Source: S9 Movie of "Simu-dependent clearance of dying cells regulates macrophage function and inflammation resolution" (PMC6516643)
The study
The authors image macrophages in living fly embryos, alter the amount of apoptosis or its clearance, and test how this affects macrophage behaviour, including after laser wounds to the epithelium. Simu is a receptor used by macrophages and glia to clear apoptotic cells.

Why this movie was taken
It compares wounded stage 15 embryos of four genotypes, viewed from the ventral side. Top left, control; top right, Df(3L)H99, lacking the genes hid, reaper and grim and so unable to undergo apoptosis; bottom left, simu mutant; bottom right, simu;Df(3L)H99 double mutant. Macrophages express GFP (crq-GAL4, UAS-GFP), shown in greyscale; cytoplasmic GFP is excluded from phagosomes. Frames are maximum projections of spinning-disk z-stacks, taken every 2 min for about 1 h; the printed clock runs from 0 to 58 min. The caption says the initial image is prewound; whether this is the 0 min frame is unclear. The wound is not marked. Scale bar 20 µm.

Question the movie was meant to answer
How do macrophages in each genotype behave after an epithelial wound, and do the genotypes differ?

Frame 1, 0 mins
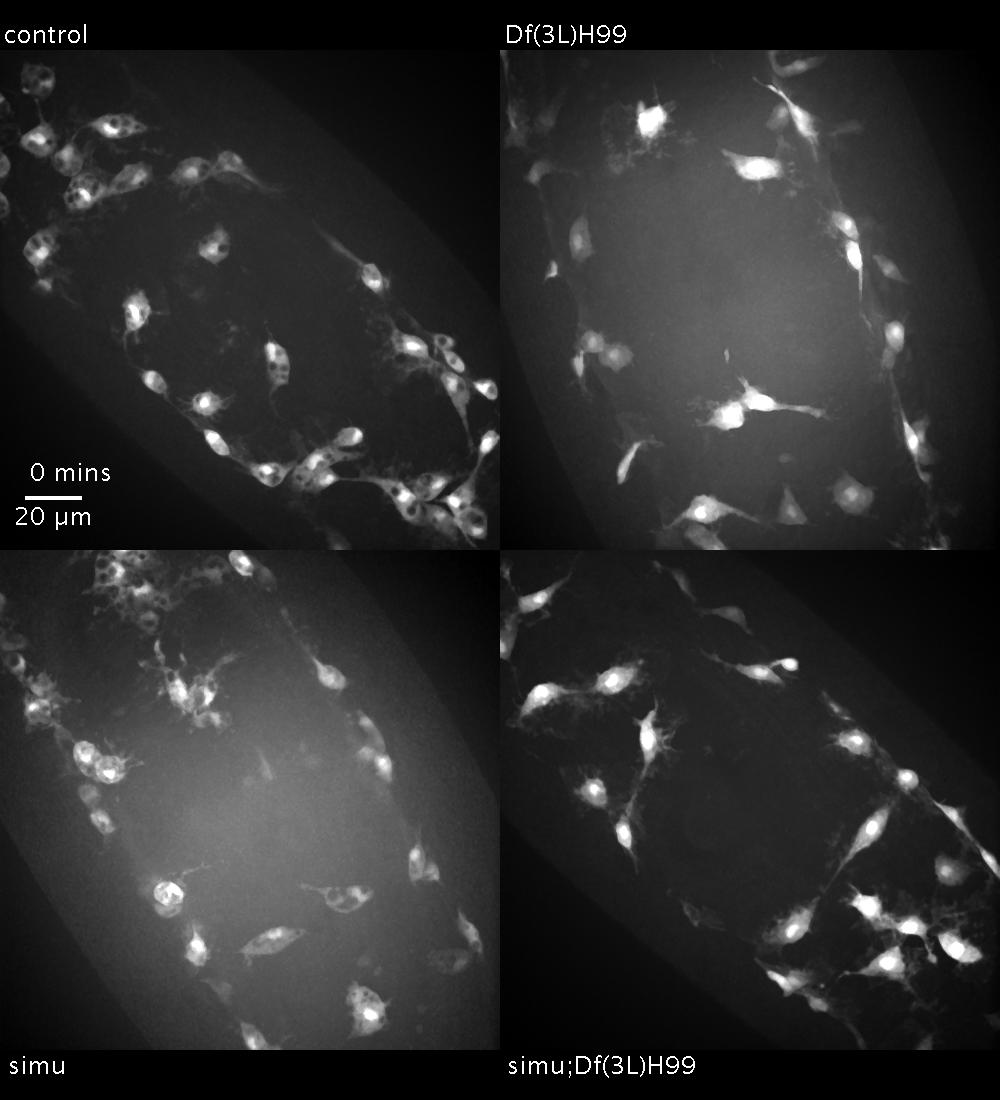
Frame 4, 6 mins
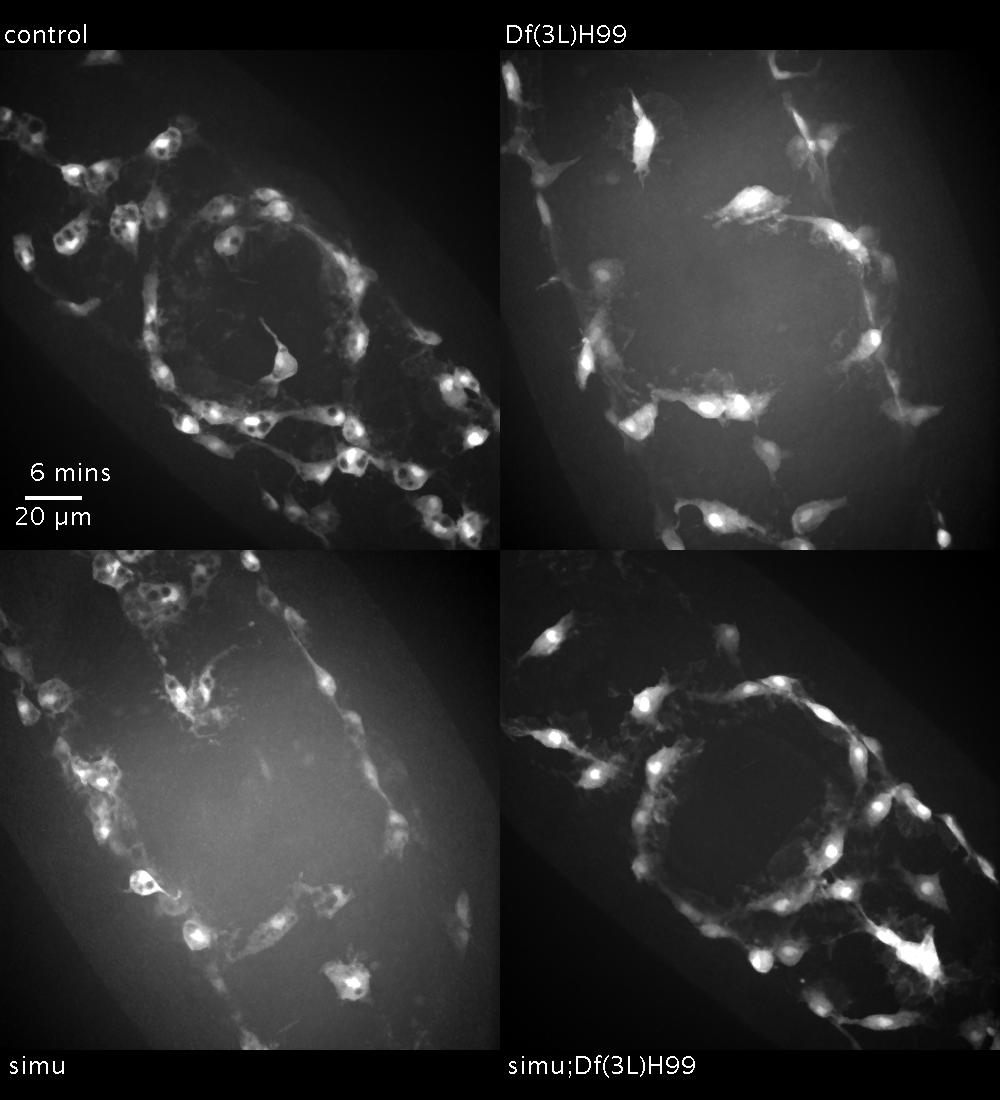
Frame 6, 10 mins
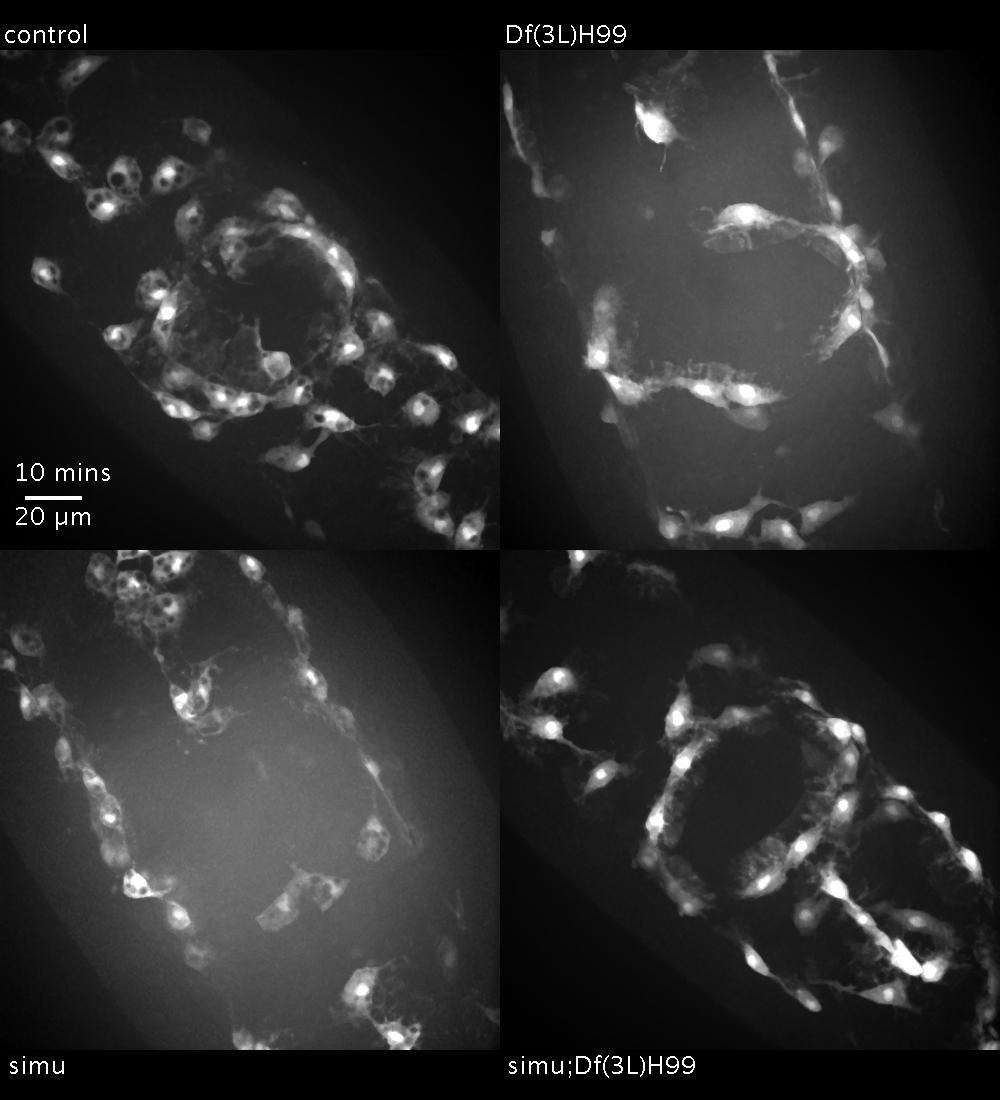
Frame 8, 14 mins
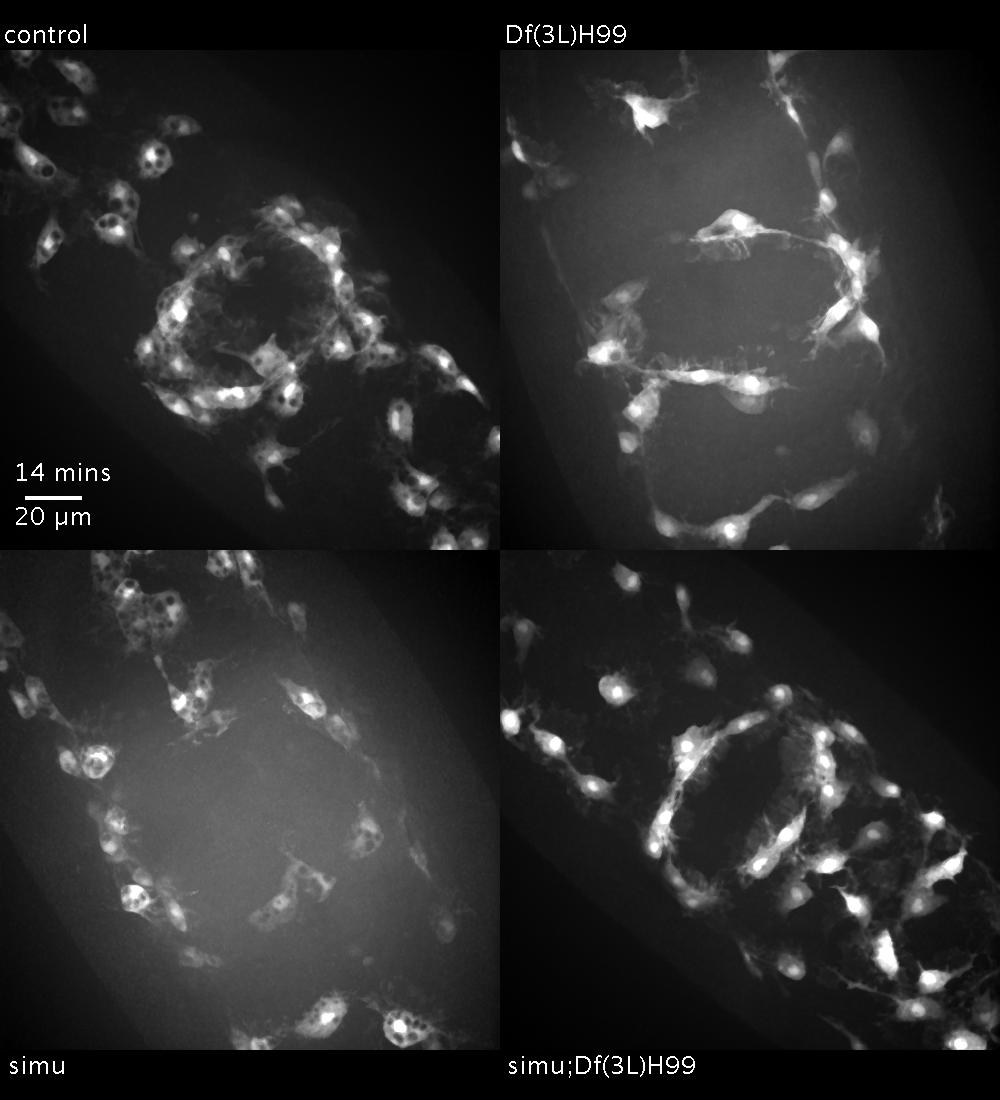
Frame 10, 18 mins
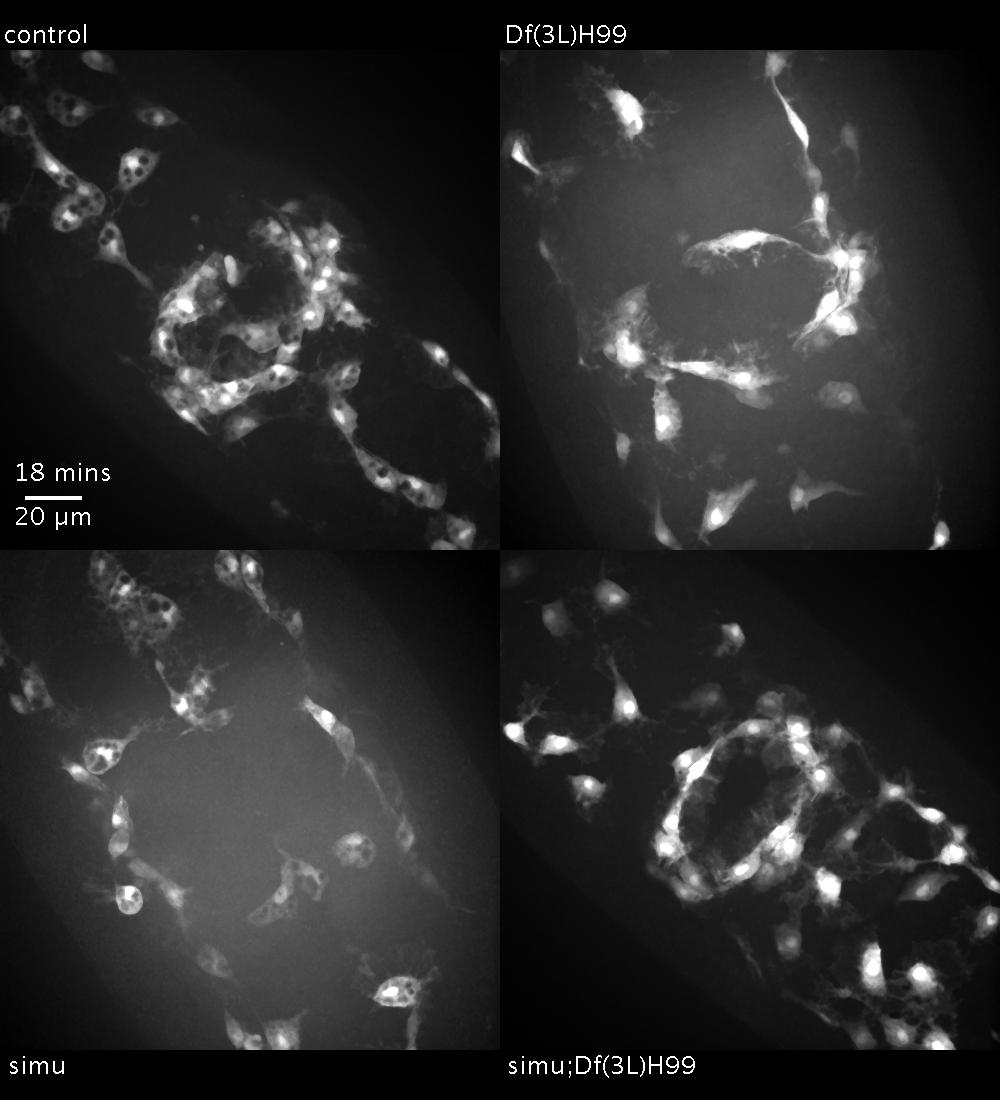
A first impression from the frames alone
The double mutant responds better than either single mutant. Seen: simu forms no ring, H99 forms slow, broken arcs, and simu;H99 forms a closed, inward-moving ring nearly as fast as control. Inference: removing apoptosis relieves the simu defect, which points to uncleared corpses as the cause. The less expected part is that losing Simu seems to improve the H99 response too. Without corpses, Simu might bind other ligands such as wound debris and slow cells, or H99 and the double mutant could differ in wound size, stage or background. One embryo per genotype cannot decide.

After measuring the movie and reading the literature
Double mutant beats H99 only in this movie
Removing cell death restores the early wound response of fly macrophages lacking Simu, as the authors report, but the movie's hint that losing Simu also improves the response of embryos without cell death rests on one embryo of each kind and is contradicted by the paper's counts from many embryos.

The test this claim needs, arrival time at size-matched wounds in many H99 and double-mutant embryos, cannot be run: there is one H99 wound movie and the wound is unmarked. The available counts go against it.

After a laser wound, fly macrophages gather into a ring. In S9, with one embryo per genotype, the double mutant's cells covered 90% of directions within 30 µm of the wound-area centre at 8-18 min, H99 at 18-44 min and simu never, over nine centres and three thresholds. So the ranking is in the pixels. Several measurements soften it. H99 does close an elongated ring and matches the double at 58 min in front, coverage and cell fill. Early front speeds overlap (1.12 and 1.49 µm/min). Within 40 µm even simu reaches 90% at some settings. Two controls in other movies need as long as H99, or longer, at 30 µm, though they are somewhat faster at 40 µm. The odd panel is therefore as much the fast double as the slow H99. H99 and simu also share brighter background and a different tilt.

In other movies, the second simu embryo (S5) again lacks a 30 µm ring, 1 of 1. The fast double did not repeat, 0 of 1: S12 closes late and loosely.

The paper covers the first half of the finding. Removing apoptosis raises the share of simu macrophages reaching wounds (Fig 6e, n = 25 and 18, P = 0.019), and non-responding simu macrophages mostly touch apoptotic fragments (Fig 7e). Density at 60 min is not rescued (Fig 6d, P = 0.30), which the authors explain by early exit (Fig 8b). This is their conclusion, for the initial response.

The second half, that losing Simu improves H99, runs against their plots. Density is higher in H99 (about 0.84, n = 26) than in the double (0.57, n = 19), and responders are no lower (77.5 vs 69%, n = 27 and 18; checks, approximate readings). Macrophage numbers before wounding are alike. The first reader's refutation condition is met. The same group calls the H99 wound defect variably penetrant; an earlier paper saw a complete block.

Seen: the ranking in one movie, and the published plots. Untested: why these two embryos differ. A small early delay caused by Simu binding debris, which H99 macrophages do engulf more (Fig 9d), is not excluded; I put it at 5%.

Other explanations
1. Simu brakes inward migration when there are no corpses. For: S9 only, 1 embryo each. Against: Fig 6d,e; S12; macrophage Simu re-expression raises the % responding in simu mutants (Fig 8c', n = 14 and 18), though with corpses present. About 5%.
2. Faster early arrival in the double, hidden at 60 min by early exit (Fig 8b: about 20% vs 6% leaving). Could reconcile S9 with Fig 6d but not with Fig 6e, and S12 does not show it. Arrival time is not plotted. About 6%, the same possibility as the novel case.
3. Wound size, position or imaging session. Plausible contributor: wound unmarked, H99 ring elongated, background and tilt paired across panels. Not separable with this movie.
4. Fewer macrophages in H99. Unlikely: midline counts do not differ among the three mutants (S1d Fig); starting segmented area in S9 is 0.057 vs 0.063.
5. Segmentation artefact. Unlikely for the double-H99 order (27 of 27 settings at 30 µm); but the claim that simu has no ring depends on the radius.

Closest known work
PMC6516643 (source, opened): nearest; same four genotypes; reports double > simu in % responding, and plots the double no better than H99.
PMC7428013 (opened, passages): repo mutants; removing apoptosis rescues speed but not wound responses; H99 wound defect variably penetrant.
PMC4912690 (opened, passages): naive H99 macrophages do not accumulate at wounds; corpse uptake primes them. Reported as a complete block, unlike S9, where the H99 ring forms.
PMC4503800, PMC8060507: search abstracts only, not opened.
What is left as new: only that 1 double-mutant embryo closed its ring before 1 H99 embryo, which did not repeat in the second double.

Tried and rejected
Largest empty circle drifted into unrelated gaps. Fixed-centre radius fails where cells lie at the centre. Refitted centre still failed for the S9 control. Front speed does not track ring formation: S5 simu scored 1.60 µm/min with no 30 µm ring. My earlier statements that coverage in S12 double never reached 90% and that H99's 30 min is slow held only for one centre and threshold, or without other controls; a check narrowed both. Sector resampling is within one embryo. Read-off Welch tests are approximate and post hoc.

